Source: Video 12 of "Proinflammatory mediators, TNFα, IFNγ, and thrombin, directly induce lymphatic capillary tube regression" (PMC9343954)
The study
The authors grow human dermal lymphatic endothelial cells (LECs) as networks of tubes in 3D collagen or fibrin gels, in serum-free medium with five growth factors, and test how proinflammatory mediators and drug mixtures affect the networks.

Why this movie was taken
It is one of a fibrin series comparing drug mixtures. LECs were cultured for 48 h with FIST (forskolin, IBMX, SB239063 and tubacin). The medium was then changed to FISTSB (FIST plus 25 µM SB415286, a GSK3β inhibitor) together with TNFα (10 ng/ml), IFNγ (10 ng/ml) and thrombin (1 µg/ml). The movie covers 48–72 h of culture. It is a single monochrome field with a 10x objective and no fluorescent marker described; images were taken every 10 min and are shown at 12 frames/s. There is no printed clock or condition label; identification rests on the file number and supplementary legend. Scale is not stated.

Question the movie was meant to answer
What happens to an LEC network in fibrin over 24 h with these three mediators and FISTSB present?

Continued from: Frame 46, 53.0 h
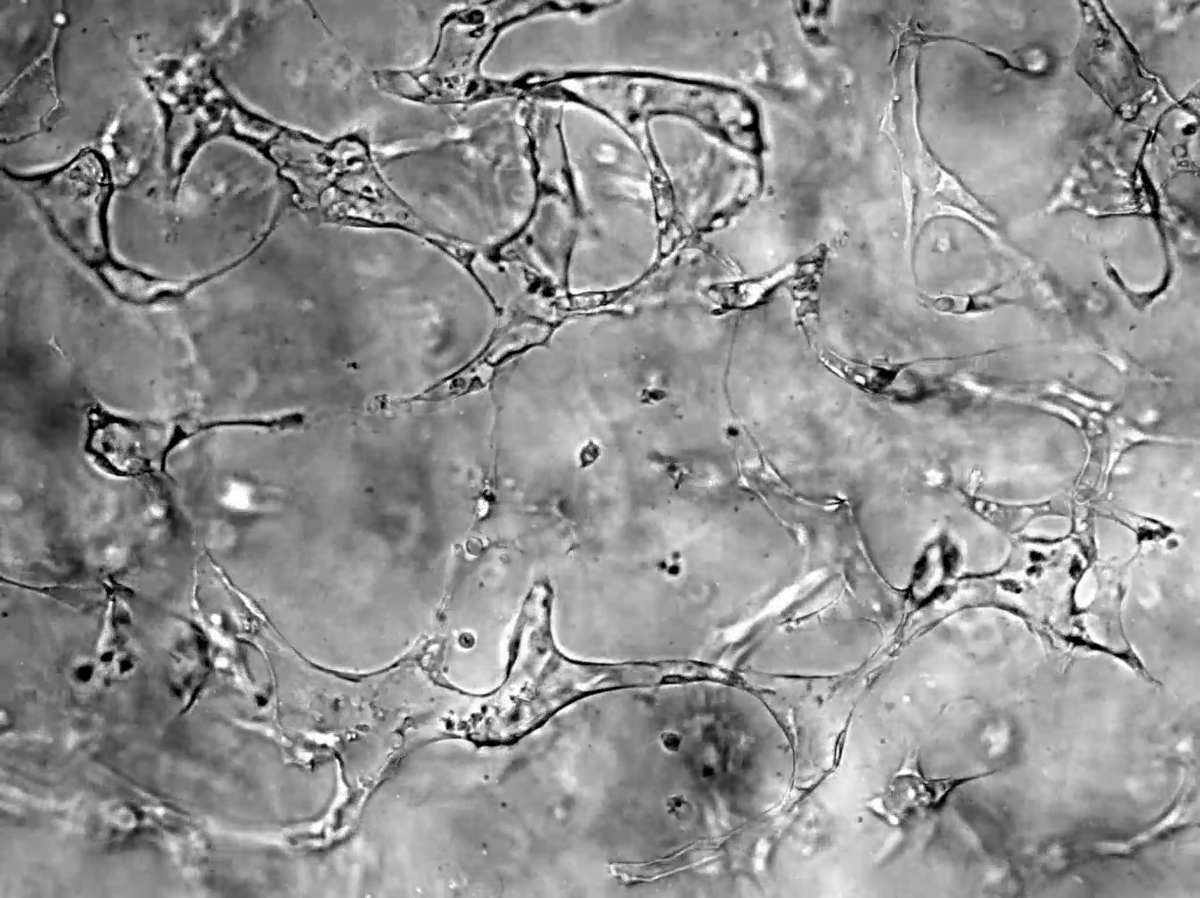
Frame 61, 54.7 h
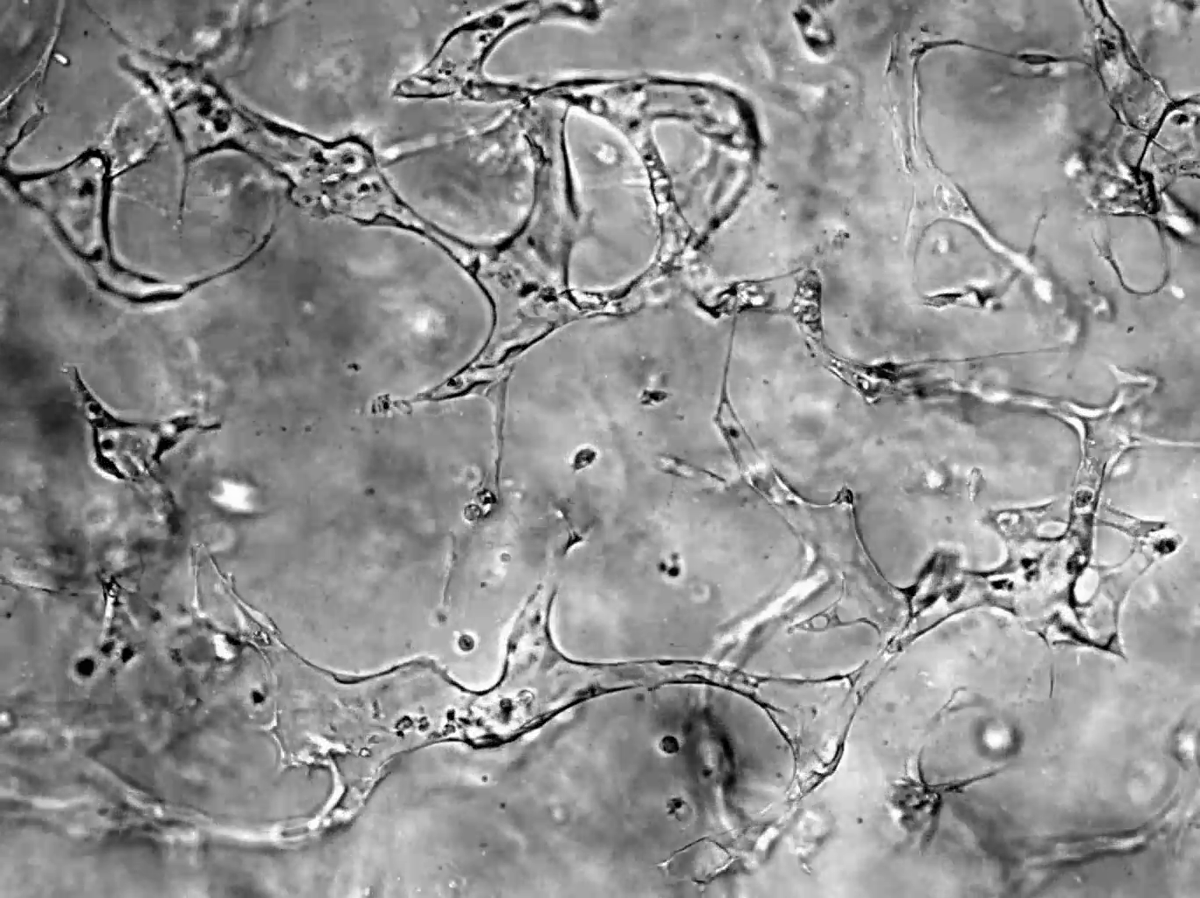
The LEC network is sorting its slender links, thickening some into cellular strands while others snap. Cells of the lower plexus creep up one fine thread toward the right end of the central plexus, so it now carries a broad cell-filled strand at its base. At the upper right, a free process that ended in a round body now stretches out and appears to join the next tube. Thread-guided spreading with new junctions is the likely route.

Further left, another thread between the central and lower plexuses parts, leaving a compact cell above and a fragment in the fibrin; the lower sheet's edge smooths to an arc, as if a tether were released. From about 54.2 h its blunt finger sends a spike back into the gap. The left node steadily withdraws its long arm, making repair of that bridge unlikely for now, but grows a spike upward. The small cell below the tall right-hand strand throws out a long process by 54.5 h, then contracts by 54.7 h, reopening the loop it seemed to close.

The cell followed since 48 h for its single large clear space loses it, narrowing to a slit and flattening against the neighbouring strand by 54.7 h; some focal drift may add to this, but no lumen is seen to form from it.

The main tubes endure, so contractility is probably pruning weakly anchored links without general collapse.

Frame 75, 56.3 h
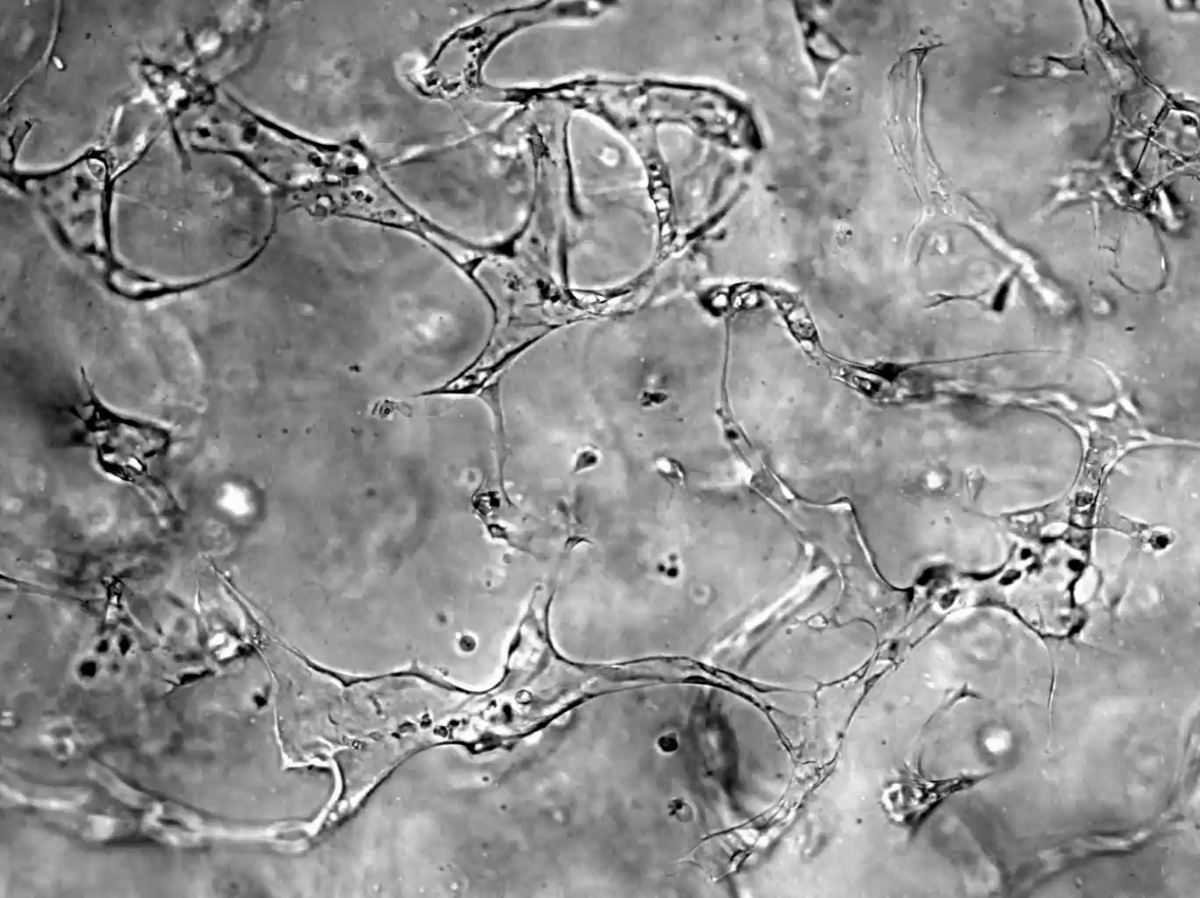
The LEC network keeps trading links: cells consolidate some contacts while tension strips others. At the right end of the central plexus, the angular, vesicle-rich bridge fills out and straightens into a smooth arch, strengthening the case that the gap reported at 51.1 h has been repaired. Its connection back to the plexus now looks narrow or lost, so the repair may have shifted the weak point. At the upper corner of the right-hand network, a cell sends a curved process onto the long fine thread by about 55.5 h and keeps it there, enclosing a new narrow loop.

Below, the strand linking that network's node to a round-bodied cell gives way after 55.5 h, and the node's lower edge recoils and rounds. The upper-right link that appeared at 54.7 h has also failed. The left node briefly extends its arm, then withdraws it.

Smoothed edges and recoil suggest actomyosin tension, but continued probing shows protrusion remains active. The thicker tubes mostly persist.

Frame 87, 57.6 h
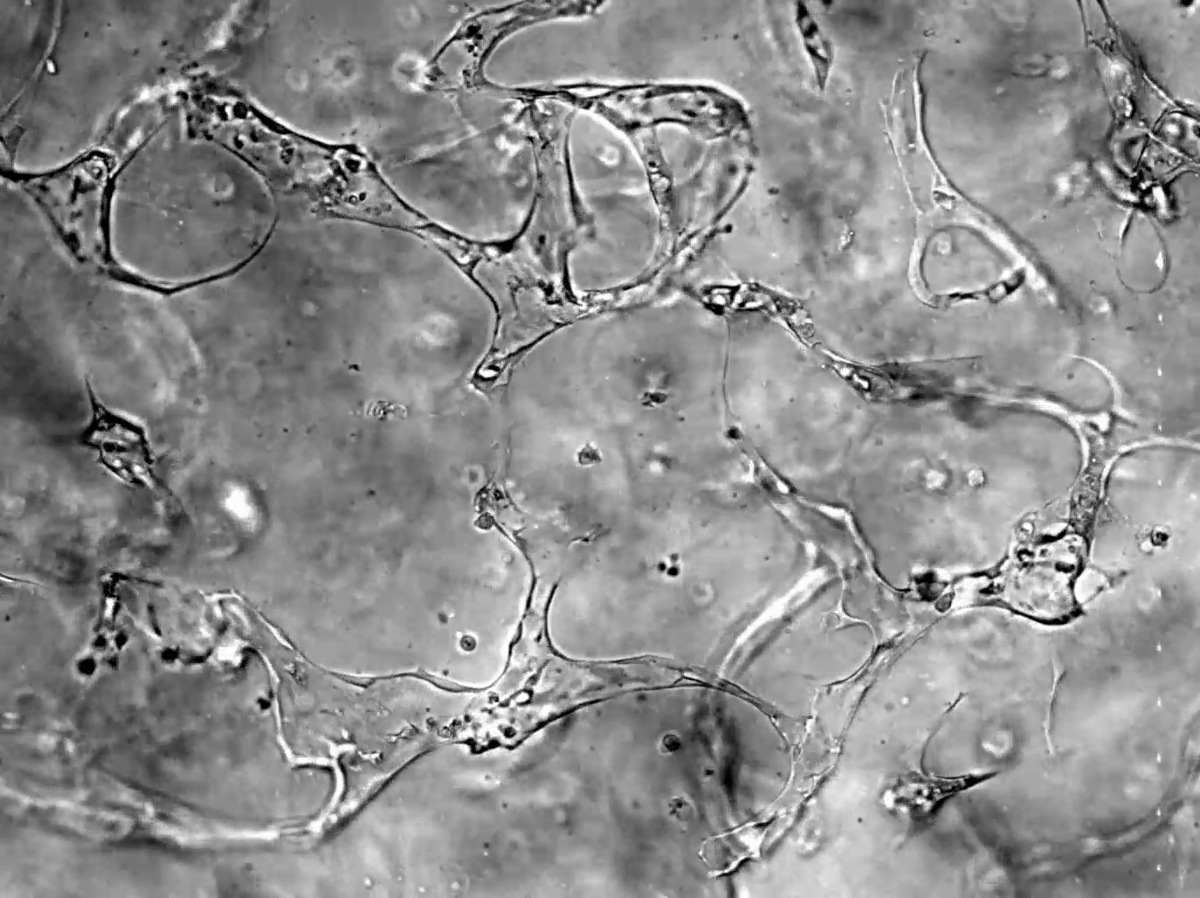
The LEC network repairs a broken link and closes a loop while other fine contacts fail. From about 56.9 h the lower plexus extends a slender process from its blunt finger, and by 57.3 h it touches the compact cell left when the thread to the central plexus parted, thickening into a thin strand by 57.6 h. That cell's upper tether thins to a faint line as the central plexus draws in its pointed corner, so the complete bridge remains precarious. The small cell below the tall right-hand strand joins the side branch again, and this loop stays closed and thickens, suggesting a firmer junction than the earlier one.

In the right-hand network, the long thread separates from the curved process, reopening the narrow loop. The node rounds up around a larger clear space, losing its link to the round-bodied cell and abandoning a filament in the fibrin. Vacuole fusion or contractile rounding could explain this; an open lumen is unproven.

Protrusion still competes with tension, and the main tubes persist.

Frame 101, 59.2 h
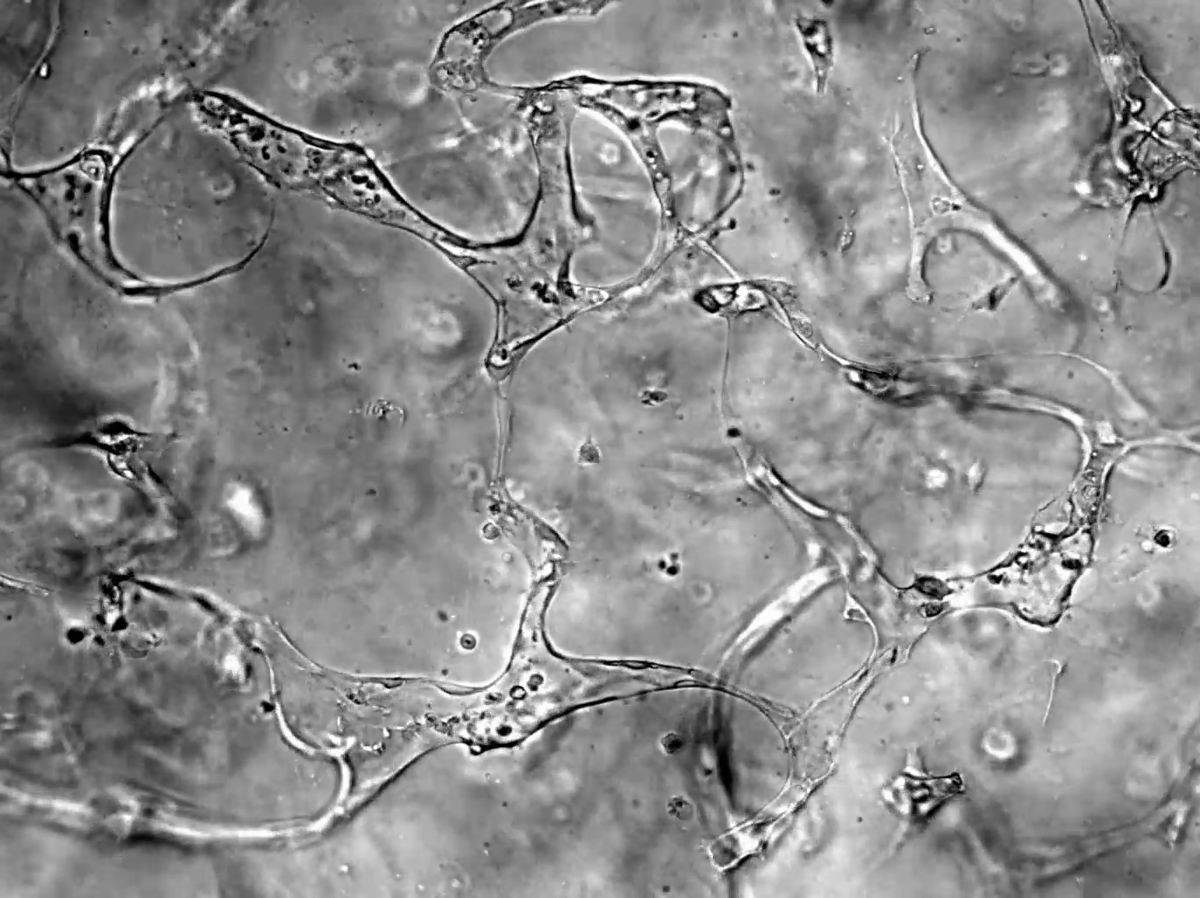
The LEC network re-establishes a long connection between its lower and central plexuses. The first thin contact slips by about 58.0 h, but the lower finger and the compact cell become one bent strand by about 58.4–58.7 h, and the upper tether then thickens toward the central plexus's corner. Cytoplasm probably flows along the old thread, allowing new junctions to form, though an open lumen is not shown. In the right-hand network, the long thread and curved process also rejoin by about 58.4 h, and by 59.2 h a fine process seems to relink the central plexus to its neighbouring bridge.

Other contacts fail. The small cell below the tall strand thins on one side, lets go and shrinks into a wedge, so my suggestion at 57.6 h of a firmer junction was wrong. The upper-left loop begins to open, its thread fading to a tapered tip just short of the plexus arm. The round-bodied cell draws in its processes.

The right-hand node loses its rounded outline and becomes angular, drawn out along the strand beside it, while dark vesicles gather at its inner edge. Its pale interior is still present, so its fate as a lumen remains open. Protrusion and repair still offset contractile pruning.

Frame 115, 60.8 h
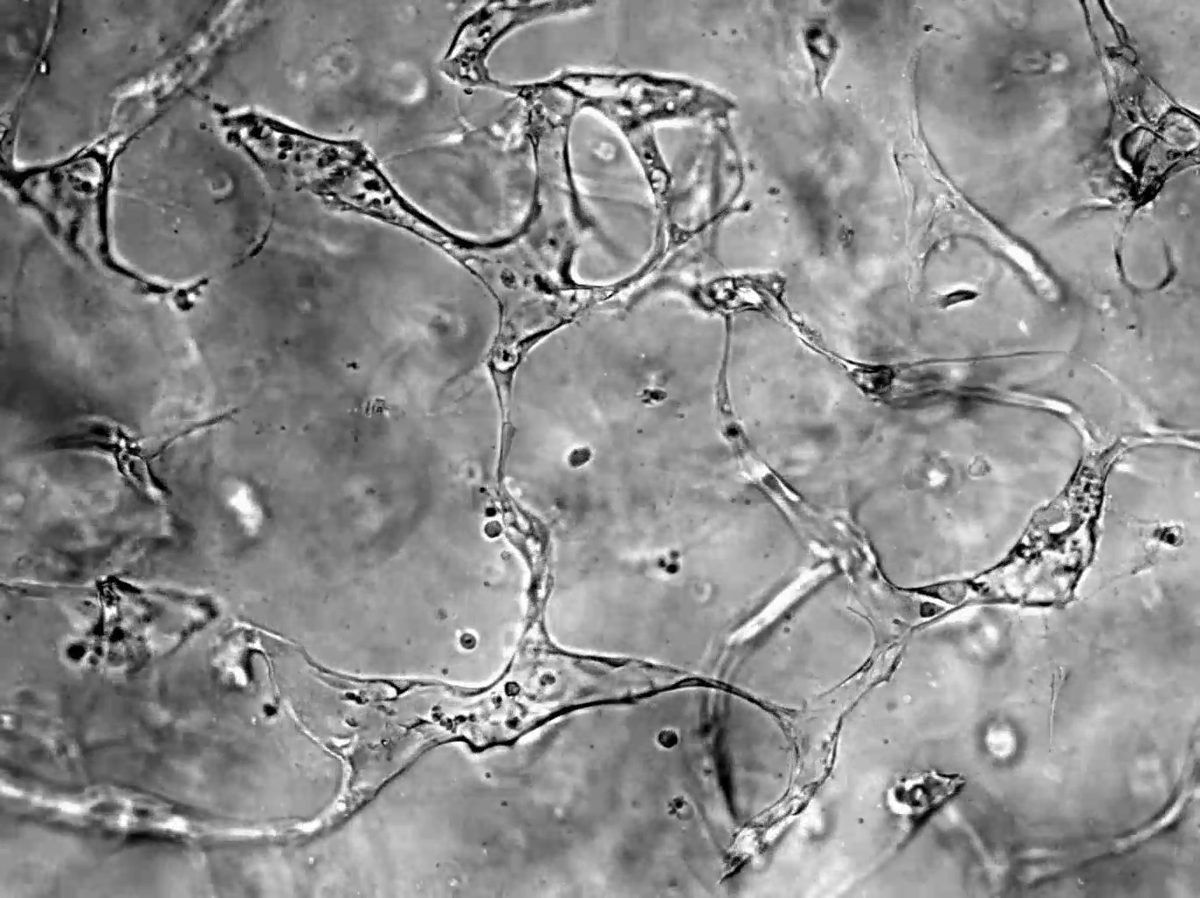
The LEC network strengthens both links below the central plexus while losing contacts at its left margin. The fine thread that cells began climbing at 54.7 h thickens past its small dark body, and by 60.8 h it forms a continuous cellular strand up to the bridge cell. The central-to-lower link repaired earlier broadens too. Cytoplasm spreading along an existing thread is the likely mechanism; new junctions or lumens cannot be seen. The bridge cell loses its diagonal thread to the plexus but now seems to touch the plexus's lower edge directly, so the contact has probably shifted.

On the left, the plexus's vesicle-rich arm pulls away from the upper-left strand, leaving a frayed tip, and the dark-bodied cell cluster at the lower left appears to part from the lower plexus. The upper-left loop is now clearly open, and its free tip shortens and becomes knobbly. The right-hand node's pale interior fills with granular and vesicular material, which argues against a stable lumen there. The released wedge cell shrinks to a dark spindle, perhaps dying, yet from about 59.6 h the left node extends a new process along the route of its lost bridge. Contractile pruning therefore remains selective.

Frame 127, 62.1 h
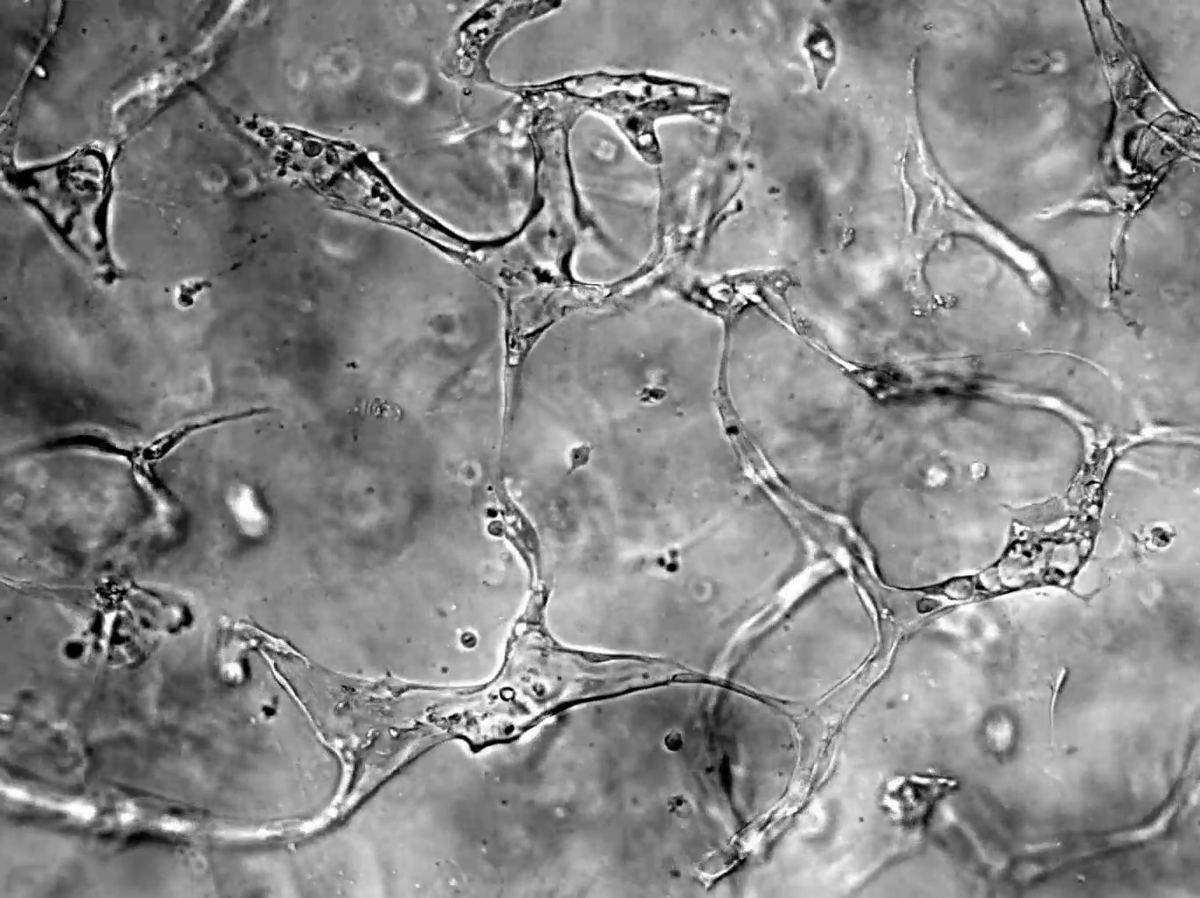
The LEC network keeps its through-going strands while cells at its weakly anchored ends pull back or break up. The released wedge cell, a dark spindle at 60.8 h, rounds up by 61.0 h and then breaks into small knobbly bodies. That blebbing and fragmentation strongly suggests apoptosis; TNFα with IFNγ could contribute, but so could loss of matrix anchorage. The upper-left loop's tip parts by about 61.2 h, leaving a detached clump in the fibrin while the cell behind it recoils into a pointed stub. Inside the right end of the upper plexus, a cell withdraws upward and leaves a fine thread. The lower-left cluster also contracts.

Regrowth continues beside these losses. From about 61.7 h a faint line again joins the central plexus's frayed arm to the upper-left strand, and the left node's process lengthens. The bridge below the plexus merges with a neighbouring process into smoother, double-walled strands, which suggests consolidation, perhaps around a lumen. The central-to-lower link survives but narrows.

The right-hand node's clear compartments enlarge and line up by 62.1 h as its edge becomes ragged. Vacuole fusion toward a lumen or stress vacuolation would both fit.

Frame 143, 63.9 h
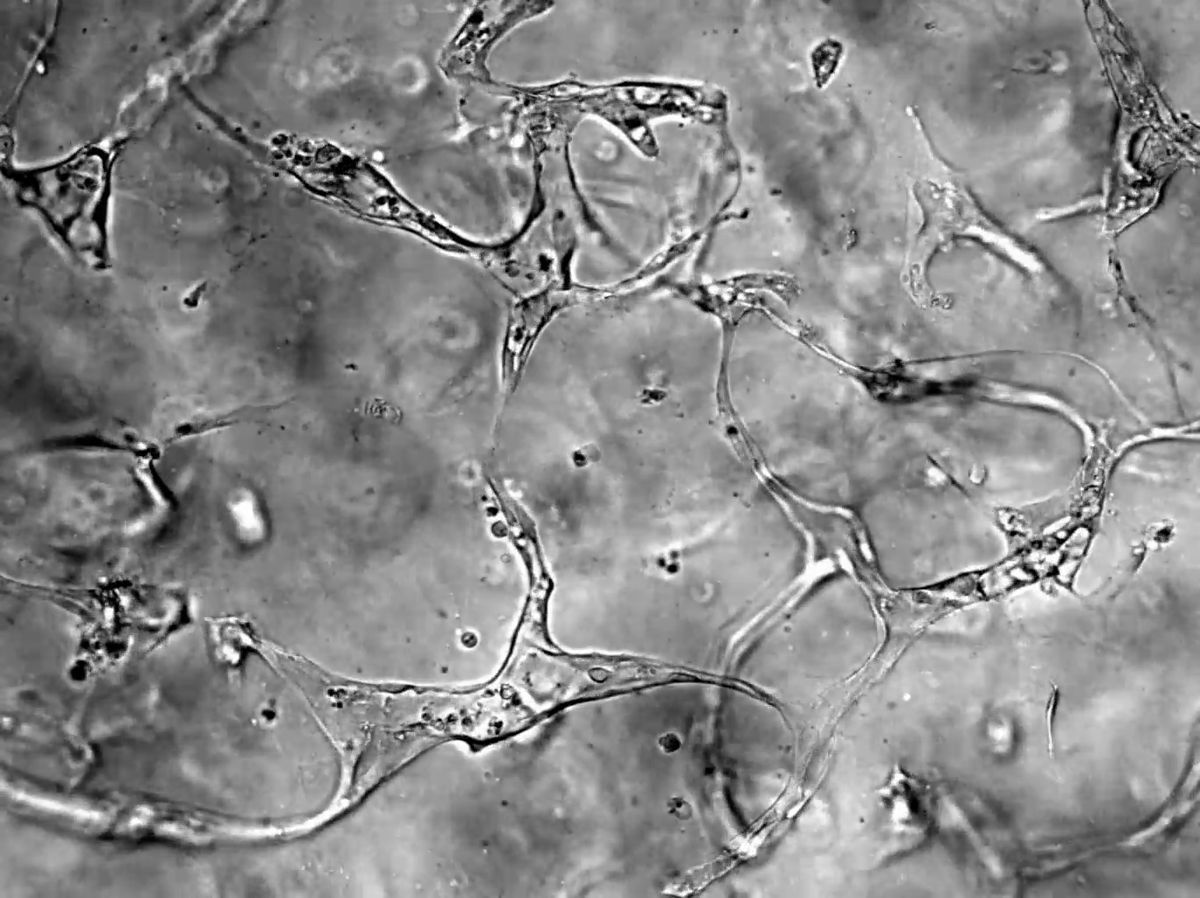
The LEC network builds a new long link on its far right while contact below the central plexus weakens. The frayed process hanging from the upper-right tube extends steadily and by about 63.6 h seems to meet the right-hand strand below, showing that protrusion still works 15 h into the inflammatory challenge. The line joining the central plexus's arm to the upper-left strand thickens into a smooth process, consolidating that repair, while dark rounded bodies cluster along the arm's upper edge, probably blebs or a dying cell. The bridge cell's link to the lower plexus fills out.

The central-to-lower link thins to a faint thread as cytoplasm gathers at both ends. Inside the upper loop, a finger has lost its lower contact and withdraws. From about 63.3 h the left node's long process, with a dense body in it, comes away from the node, so it is probably a separate cell, still perhaps tied by a thread.

The right-hand node flattens into a narrow strand but keeps a row of clear compartments, and by 63.7 h sends a fine process inward. Vacuoles could be lining up there, though stress vacuolation remains possible. A small isolated cell rounds and darkens by 63.1 h, then shrinks, which suggests death, but the main tubes persist.

